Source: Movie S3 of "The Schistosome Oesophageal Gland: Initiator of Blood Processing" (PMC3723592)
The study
The authors examine the esophagus of adult Schistosoma blood flukes, the short muscular tube joining the oral cavity to the gut, and the cells around its anterior and posterior parts. They use confocal and electron microscopy, live filming and localisation of gene products.

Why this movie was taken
It is part of a series analysing blood feeding in live, untreated adult S. mansoni, described as male worms (the caption does not give the sex). Worms were perfused from mice 7 weeks after infection and filmed in culture medium at 37°C with a dilute suspension of washed mouse erythrocytes, which had settled around them. Single greyscale brightfield view on an inverted microscope; no stain or fluorescent marker, so contrast comes only from light absorption and scattering. The head end of one worm is in view. Movies were acquired at 5–16 frames/s; the exact rate and magnification of this one are not stated, and the end frames show no clock, labels or scale bar.

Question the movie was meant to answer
What happens to ingested blood in the esophagus of a feeding worm?

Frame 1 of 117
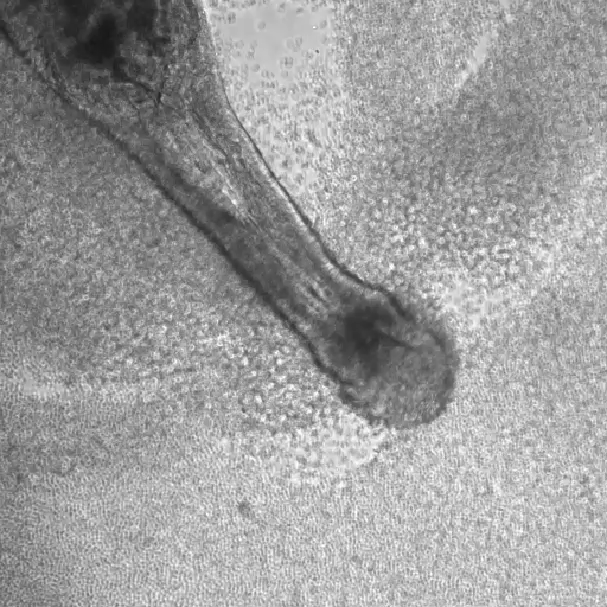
An adult schistosome feeds by drawing host blood through the mouth, within the muscular oral sucker, into a short esophagus. Other work divides this tube into anterior and posterior compartments, each ringed by secretory cell bodies and lined by a tegument-like syncytium; erythrocytes gather in the anterior one, then pass as a bolus to the posterior one (PMC4269844). The gut is blind-ended, so digestive waste must later leave by the same route. The experiment asks whether red cells reach the gut intact or are altered in transit, and where; without a stain, their fate must be read from cell outlines, light absorption and movement.

Here the worm lies among plentiful settled erythrocytes, with its rounded oral sucker at the free end and the narrow neck leading back to the broader body. Very dark material there is probably gut content rich in heme pigment from earlier meals. Just behind the sucker's base, a short dark core between pale margins sits where the companion film of this same worm marks the anterior esophageal bulge slowly inflating with erythrocytes, so it probably holds freshly ingested blood. The pale spindle nearer the gut is the posterior compartment, which that film describes as holding a plug of host leucocytes. The dark patch at the sucker's base could be packed blood or thick, folded oral lining around the esophageal entrance. I cannot resolve individual red cells inside the esophagus, and one frame cannot show movement.

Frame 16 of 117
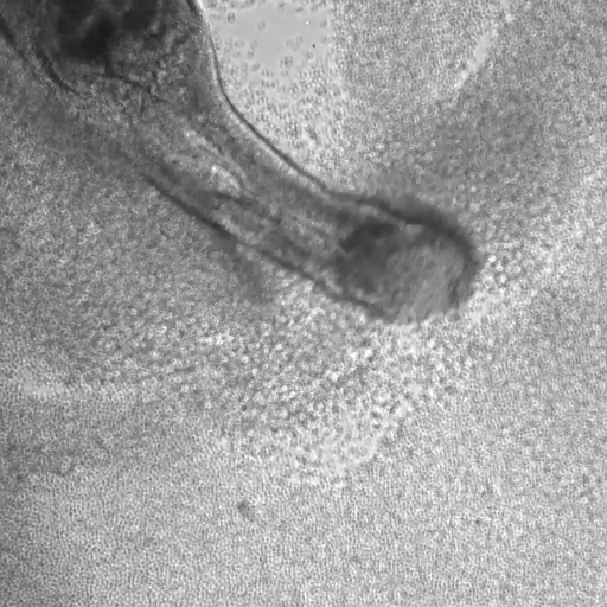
The worm is probing with its head, swinging the oral sucker from side to side. After small sways back and forth, it makes one fast, larger sweep over the last few frames, and the sucker's interior smears with the speed. The neck curves and looks somewhat shorter, as expected if longitudinal body-wall muscle contracts more on the inside of the bend. This could bring the mouth to fresh erythrocytes, though unattached worms in culture also move this way without feeding. The settled cells where the head had been are left disturbed.

The anterior esophageal bulge keeps its place just behind the sucker, its dark core between pale margins visible until the fast sweep blurs it. If that core is blood, the worm is holding it in the anterior compartment and has not yet passed it on. The dark patch at the sucker's base changes from compact to angular to broader, yet also stays put, which fits muscle and folded oral lining around the esophageal entrance, though a held mass of blood is not excluded. No bolus visibly travels along the neck, and the pale posterior space shifts mainly with the bending.

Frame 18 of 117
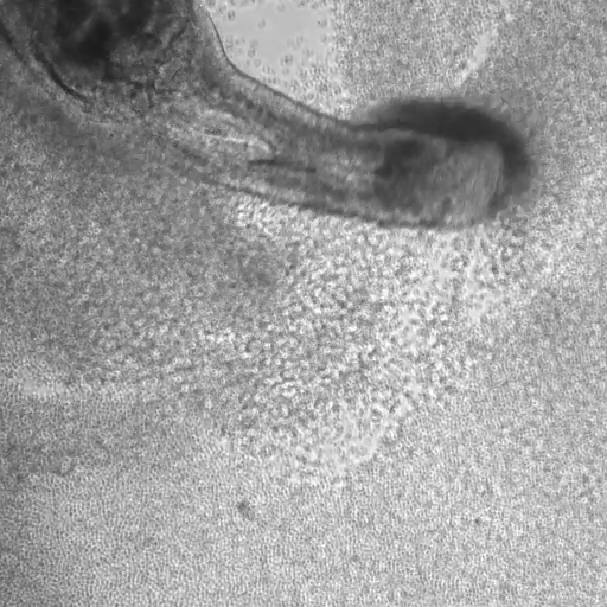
The worm continues its head sweep in the same direction, and the oral sucker is now ploughing the loose red-cell layer. Over two frame intervals, roughly 0.1–0.4 s at the stated acquisition range, a diffuse dark crescent thickens outside the sucker's leading edge, while the bed behind it is left loosened, with gaps between cells. The crescent is most likely erythrocytes heaped several deep, absorbing and scattering more light together than a single layer does; a tilted sucker rim could add to it. Such a heap would put concentrated cells near the mouth, but this may be a by-product of bending rather than deliberate gathering.

The dark patch at the sucker's base travels with the head and does not move back into the neck, again favouring fixed tissue or held material over a swallowed bolus. A thin dark line along the neck axis has straightened and become clearer; it may be a closed part of the esophageal lumen or a tissue boundary. Ingestion remains unshown.

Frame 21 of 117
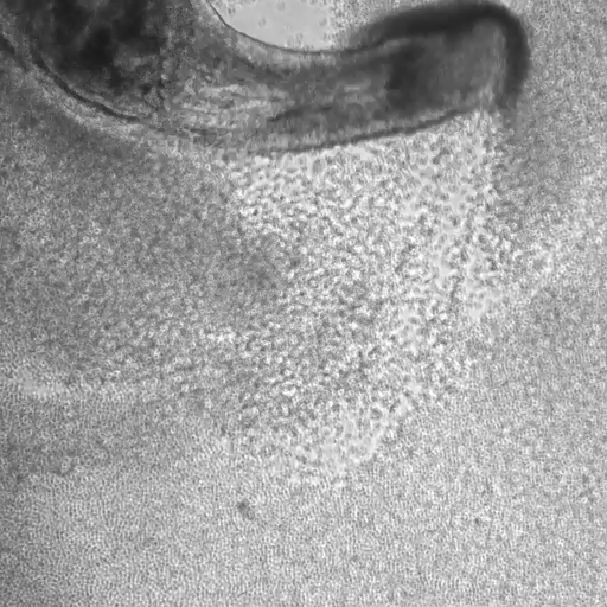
The worm is still bending its head the same way, pushing red cells ahead of the oral sucker. The dark crescent moves with the sucker and now wraps around its tip, with a diffuse tail. The band of bed it has just crossed is stripped of much of its cell layer and transmits about a fifth more light, while the denser bank beyond its path is left as it was. That strengthens the earlier reading of heaped erythrocytes over a tilted sucker rim. Behind the sucker, loosely spaced cells remain as separate outlines.

The neck's inner curve tightens, while the dark gut region shifts toward the neck base. Longitudinal muscle shortening on the inner side of the bend would explain the curve, perhaps with some whole-body movement. One open, pale streak in the neck gives way to several finer ones. This could be a lumen changing shape or tissue folding under compression, and I cannot separate them.

The patch at the sucker's base squares off into a broader band but stays with the sucker. The anterior bulge can no longer be made out in the fast-moving neck. Nothing visibly moves toward the gut, so the worm has gathered cells near its mouth without visibly swallowing any here.

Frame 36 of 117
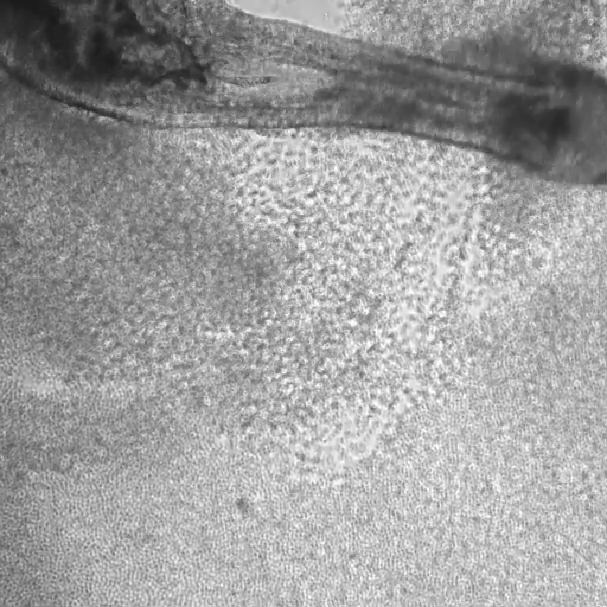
The worm reverses its sweep and reaches out with an extended neck. Its head carries on out of view, then returns across the red-cell bed, quickly at the end. The neck is now straighter and, from the front of the dark gut to the sucker's base, roughly a third longer. Relaxing longitudinal muscle, with circular muscle squeezing against the body's fluid-like tissue, would probably extend it this way. The dark gut front also moves forward, perhaps through whole-body movement.

While the head is away, the swept band stays thinned, with a sharp edge against the untouched, denser bank beyond it, confirming that the sucker carried cells off. The sucker then comes back over part of that bank.

Straightening reveals a pale, spindle-shaped space with a fine dark line inside, between the gut and the denser neck zone, and long streaks farther forward. The space is the posterior esophageal compartment by its position, and the fine line may be its lumen or the edge of a leucocyte plug. Thin dark lines also run along the anterior neck, but no compact anterior bulge is visible as in the opening frames. The stretched neck may have drawn it out, or its contents may have moved on while the head was out of view. The patch at the sucker's base is compact again. No bolus is seen in motion.

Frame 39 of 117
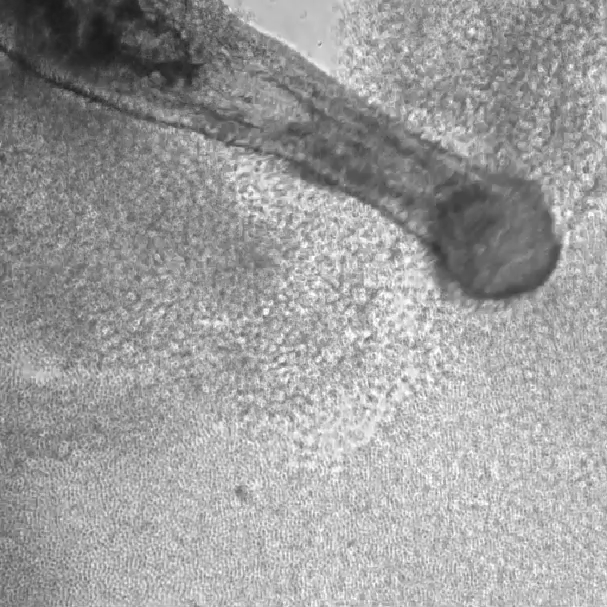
The worm swings its head back across the red-cell bed, bending the extended neck the opposite way along its forward half and bringing the whole oral sucker into view. The gut front barely shifts, so the neck itself drives most of this movement, probably by longitudinal muscle tightening on the new inner side. The neck also shortens slightly.

The patch at the sucker's base loses its compact, waisted outline, spreads into a crescent and fades into the cup within about 0.2–0.6 s. The sucker could be tilting so that its thick base is seen through the cup, or its muscle could be relaxing and opening the oral cavity. Blood dispersing from a packed mass is also possible, but no matching dark pulse enters the neck. The sharp dark edge on the sucker's leading side is probably its muscular rim.

The pale spindle before the gut narrows and becomes streaked as the neck bends, so it is deformable, but this alone does not show peristalsis.

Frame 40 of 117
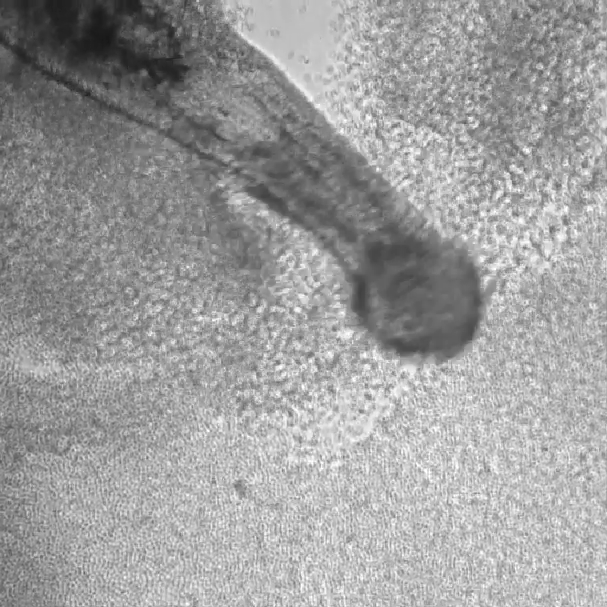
The worm continues the same head swing, carrying the oral sucker about one sucker-width across the bed in a single frame interval, roughly 0.06–0.2 s at the stated acquisition range. The neck shortens by about a tenth, and its inner edge curves most sharply just behind the sucker. This fits longitudinal muscle contracting along the neck and more strongly on the inner side. A short, dense band appears where the sucker meets that inner edge, probably body wall or sucker rim folding as the joint flexes.

The dark patch at the sucker's base becomes more diffuse, but the cup is smeared by its speed, so I would not read this as blood dispersing. The neck looks more uniformly dense, probably because shortening thickens its tissue, and no discrete bolus moves toward the gut. Loosened, separate erythrocytes lie where the sucker has just been, so it is still stirring the bed, with ingestion unshown.

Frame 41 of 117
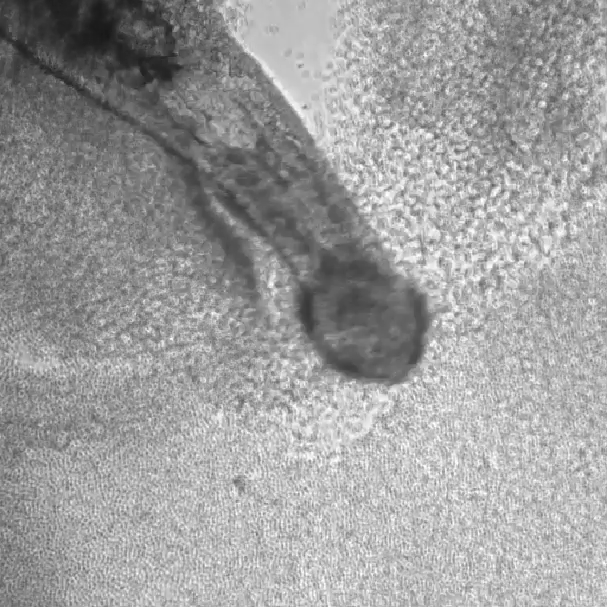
The worm keeps swinging its head the same way, but the oral sucker now moves only about half its own width in one frame interval, so the sweep is slowing. The neck shortens slightly again while the gut front stays nearly still, consistent with longitudinal muscle still contracting within the neck.

As the neck approaches the loosened bed, a dense band sharpens along its inner side, separated from it by a pale gap. This is most likely the earlier bank of erythrocytes, packed more tightly by the advancing neck and the fluid ahead of it, though an out-of-focus body-wall fold could look similar.

Dense margins now line both sides of the sucker, so the short inner band I called a fold is more probably its thick muscular wall seen edge-on. The dark patch remains at the sucker's base, with a diffuse part inside the cup. The neck looks mottled, but no bolus moves through it, so swallowing is still not shown.

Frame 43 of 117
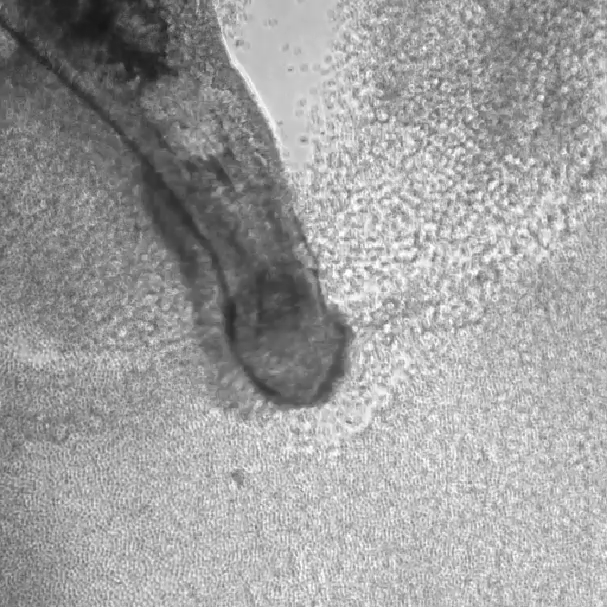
The worm is slowing its sweep: the oral sucker moves about half its width in the first frame interval and only about a fifth in the second. The outer edge of the neck base and, slightly, the gut front now swing the same way, so the bend probably draws in muscle farther back than the neck alone.

The pale gap closes as the neck meets the dense band on its leading side, and the band is displaced outward and spreads as a diffuse fringe beside the sucker. It could be erythrocytes banked and pushed by the worm, or body wall out of focus.

As the head slows, the dark patch is again a compact, straight-sided block at the sucker's base, with a fine dark line along it. Its return there weakens the idea that blood had dispersed and favours oral or esophageal-entrance tissue, though held blood remains possible. Farther back, a thin dark streak now stands at the front edge of the pale posterior compartment, pointing into it. It could be blood in the narrow passage from the anterior compartment, or a fold of the lining, and it does not yet enter the pale space.

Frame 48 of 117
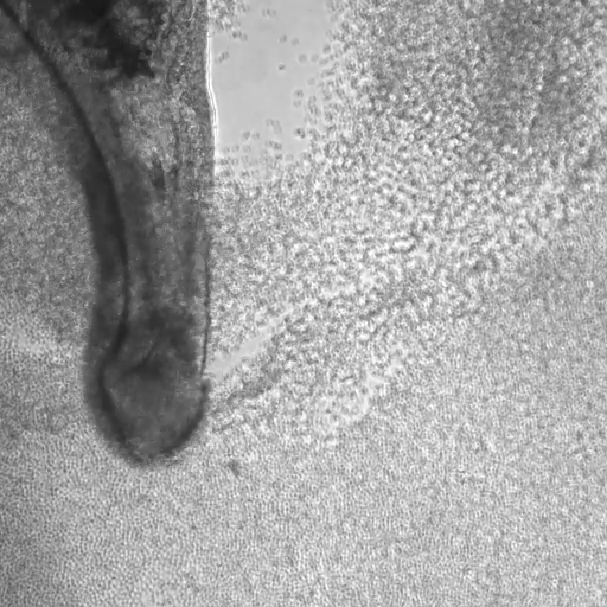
The worm has not finished its sweep: it carries its head on the same way at a slower, fairly steady pace, about a fifth to a third of a sucker-width per frame. It also extends, with gut front to sucker tip roughly a tenth longer while the gut front barely advances. Circular muscle squeezing the neck as longitudinal muscle relaxes would explain this and the straighter trailing edge.

The sucker leaves a cell-free streak behind its rim, so it is sweeping erythrocytes off the bed. The dense band now hugs the leading side with a smooth outline; that makes out-of-focus body wall more plausible, perhaps with banked cells outside it.

The dark streak at the entrance to the posterior esophageal compartment thickens into a plug-like finger, about one red-cell diameter wide and four to five long. It lies mostly in front of the pale space with its tip at the edge, still about eight cell diameters from the gut front. This fits blood collecting at a narrow inlet, though no individual cells can be seen in it and a lining fold would look similar.

The oral sucker narrows and its cup darkens late on, while the basal patch spreads into a cap and a dark oblique line forms in front of it. Contraction folding the oral lining, or rotation, fits; cells entering the mouth remain possible.

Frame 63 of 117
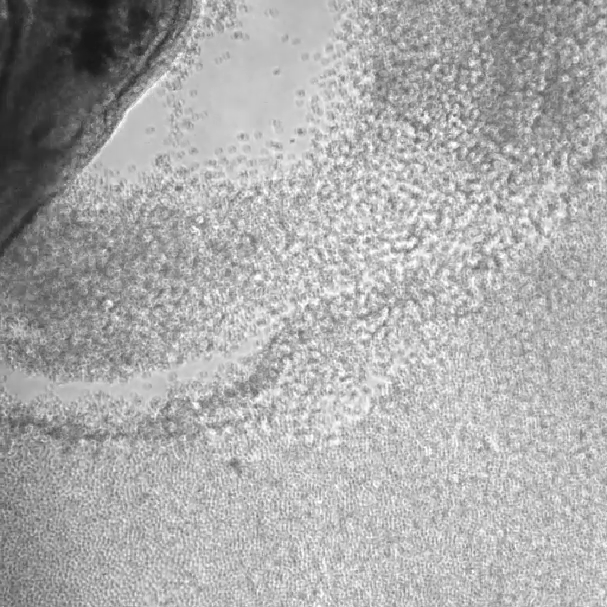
The worm appears to move ingested material into its posterior esophagus. At first it holds its head almost still, and the dark finger that stood at the front edge of the pale posterior compartment lengthens backward into it over about five frame intervals, roughly 0.3–1 s at the stated acquisition range. Its rear tip advances from about eight to six red-cell diameters from the gut front while the neck grows longer, so neck shortening does not explain the approach. It then lies as a slender dark core inside the pale space, about one cell wide and five long. Blood passing from the anterior compartment is the most likely reading, and in other work peristalsis drives such a bolus onward (PMC4133383). A fold turned into view by rotation remains possible, and I see no separate cells in the core and no squeezing wave behind it.

The worm then swings its head rapidly out of view, the gut front following much less far, which points to longitudinal muscle contracting on the leading side of the neck base. The posterior core becomes indistinct as the body turns.

The sucker leaves a curved, cell-free track with a dense ridge of erythrocytes along its outer edge. The track is narrower than the sucker, so probably only part of its rim scrapes the floor. The dense band on the leading side keeps its width and travels with neck and sucker, so it is more likely body wall out of focus than banked cells.

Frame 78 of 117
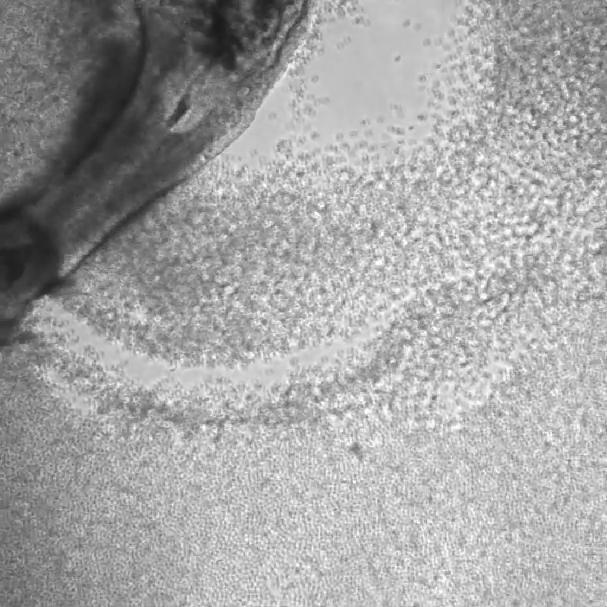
The worm has nearly stopped sweeping and holds its neck in the bent position. The cleared patch, the scraped track and the neck shift together through the view, so the camera field is following the animal; the oral sucker's return to view is mostly this, not a return swing. The track now visibly leads up to the sucker, showing that the head kept scraping red cells while hidden.

Just in front of the dark gut, the posterior esophageal compartment goes from a faint curved line to a sharp pale space around a dark core. The core has the width and much of the length of the one that entered this space before the head swung away, so the body has probably turned it back into focus, although the lumen may also have opened. It now lies about five red-cell diameters from the gut front, compared with six before. The core is probably retained blood, perhaps beside a leucocyte plug, but a lining fold is not excluded; individual red cells are not resolvable. It has not reached the gut, and no fresh bolus arrives from the neck.

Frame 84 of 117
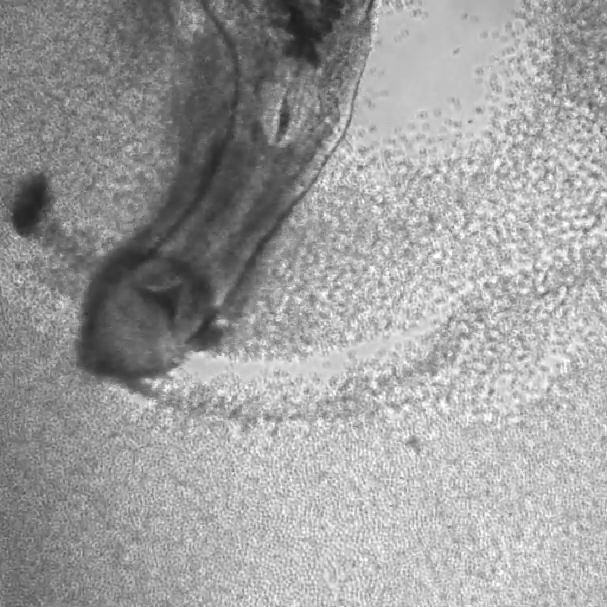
The worm now genuinely swings its head back: the oral sucker advances along its own scraped track and covers the far end, a larger shift than the moving view explains. The neck and gut front follow less far, fitting muscle relaxing on the old inner side and tightening on the other.

The sucker turns its cup into clearer view, and the basal patch resolves into an angular fold within a muscular ring. This favours oral lining around the esophageal entrance over a held blood mass. A small dark nub on the new leading side may be heaped erythrocytes or folded rim.

The pale posterior space broadens around its dark core, which keeps its length of about four red-cell diameters and its distance from the gut. The compartment is probably dilating around retained contents, though rotation could contribute. No bolus crosses the neck.

A dense clump with a faint trail now lies outside the sucker, brought into view by the moving field. It may be regurgitated waste or packed cells, but its release was not seen.

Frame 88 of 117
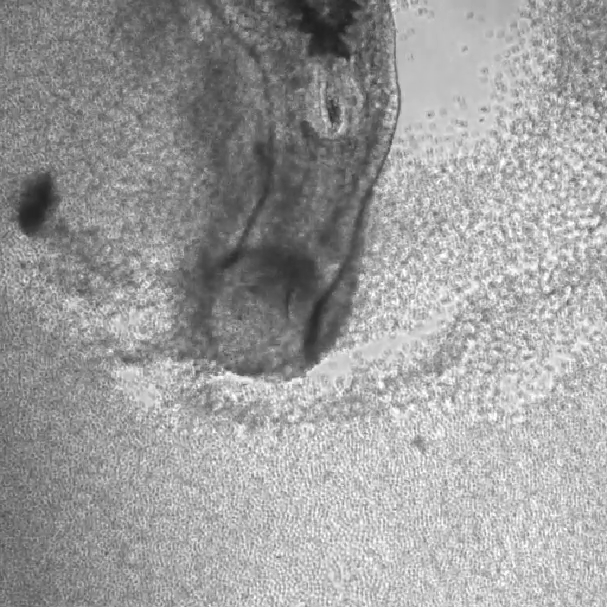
The worm carries its head back along its scraped track, about one sucker-width over four intervals, fastest early and then slowing. The neck straightens while the gut front follows only a little, so relaxation of the old inner-side muscle and contraction opposite it probably still drive the swing. The sucker uncovers a small cell-free patch at its former tip, and the dense clump stays behind, so it is not attached to the mouth.

A pale notch briefly opens at the sucker's leading edge, then closes as the dark nub there stretches into a band continuous with the body margin. That favours folded rim or body wall over heaped erythrocytes. The angular fold softens into a diffuse cap, probably as the sucker rolls or its lining relaxes. Grains across the cup could be red cells inside or beneath it.

The posterior space now extends as pale lines toward the gut, like a tube, but its dark core shortens, becomes speckled and stays short of the gut. Contents shifting or a lining fold changing shape both fit; no bolus crosses the neck.

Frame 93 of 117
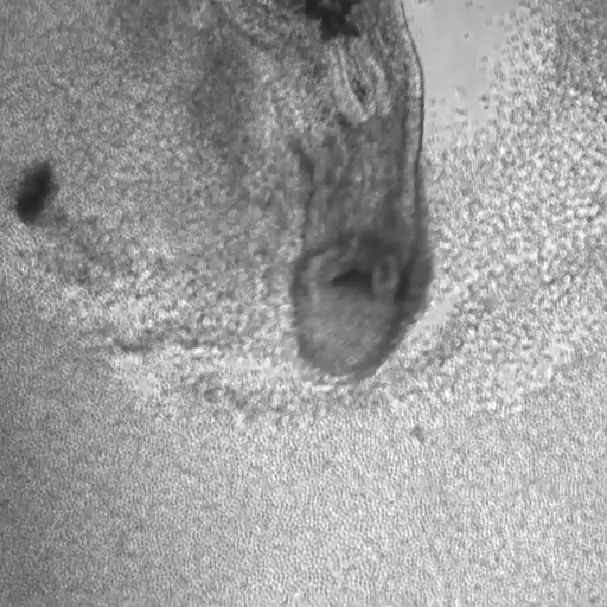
The worm keeps swinging its head back, slowly at first with almost no advance mid-interval, then fast over the last two frames, covering more of its scraped track. The neck straightens as the gut front follows slightly, so renewed longitudinal contraction on the leading side probably drives it.

The oral sucker also rolls or tightens: its trailing rim sharpens, and the diffuse cap resolves into a dark, concave-sided triangle, then a wedge beside a pale-rimmed oval. The oval is several red cells wide, too large for one erythrocyte. This most resembles the folded oral lining and the esophageal entrance coming into view, possibly opening, although held blood could fill the wedge.

The posterior space stays open, its pale walls more separated around a speckled core that holds its distance from the gut. No bolus crosses the neck.

A dense shadow beside the neck base stays put as the neck departs, so that part of the band is not neck wall as I had read it; banked cells or another out-of-focus body region fit better.

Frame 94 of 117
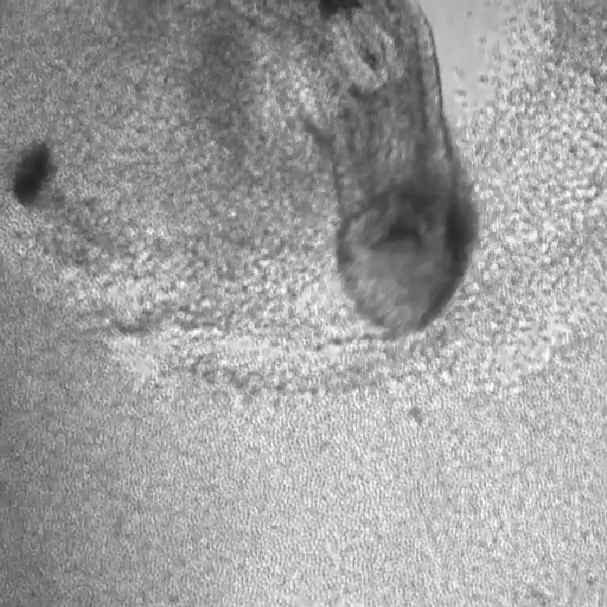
The worm continues its fast return swing: relative to the bed, the oral sucker crosses nearly half its width in one interval, and its tip is pulled slightly back toward the body. The gut front hardly moves and neck length is nearly unchanged, so the neck mainly pivots near its base, probably through unequal longitudinal contraction. The sucker covers the next stretch of its scraped track and uncovers the cleared strip and erythrocyte ridge behind it.

Inside the cup, the pale-rimmed oval vanishes and the dark wedge becomes a shallow arch, while the sucker's leading wall becomes a broad, dense crescent. Rolling of the sucker, with its muscular wall turned edge-on and the oral lining refolding, would explain all three. The entrance may have closed, but such a brief oval is weak evidence that it opened.

The posterior space looks less sharply walled, partly from motion, and its core stays short of the gut. No bolus crosses the neck.

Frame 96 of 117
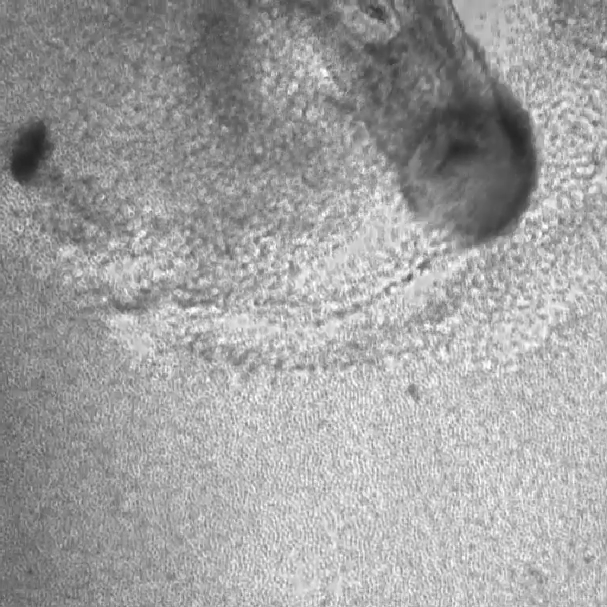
The worm continues its fast return swing while pulling the head back. Relative to the bed, the oral sucker covers about two-fifths of its width in each interval without slowing. The dark core of the posterior space also draws back toward the body, and the distance from core to sucker base shortens by nearly a tenth. Longitudinal muscle is therefore probably contracting along the neck and farther back, not only bending it as in the last interval.

The departing sucker exposes a thin row of erythrocytes between cell-depleted strips, in line with the earlier track. Uneven contact along its rim could leave such a row, though the two sweeps cannot be separated here.

The arch in the cup becomes an oblique, diffuse patch at the sucker's base as the cup darkens evenly, again fitting rolling and refolded lining, with held blood possible. The posterior space rounds into a pale rim around its core, which does not advance within it. No bolus crosses the neck, and the gut front is leaving view, so delivery to the gut cannot now be judged.

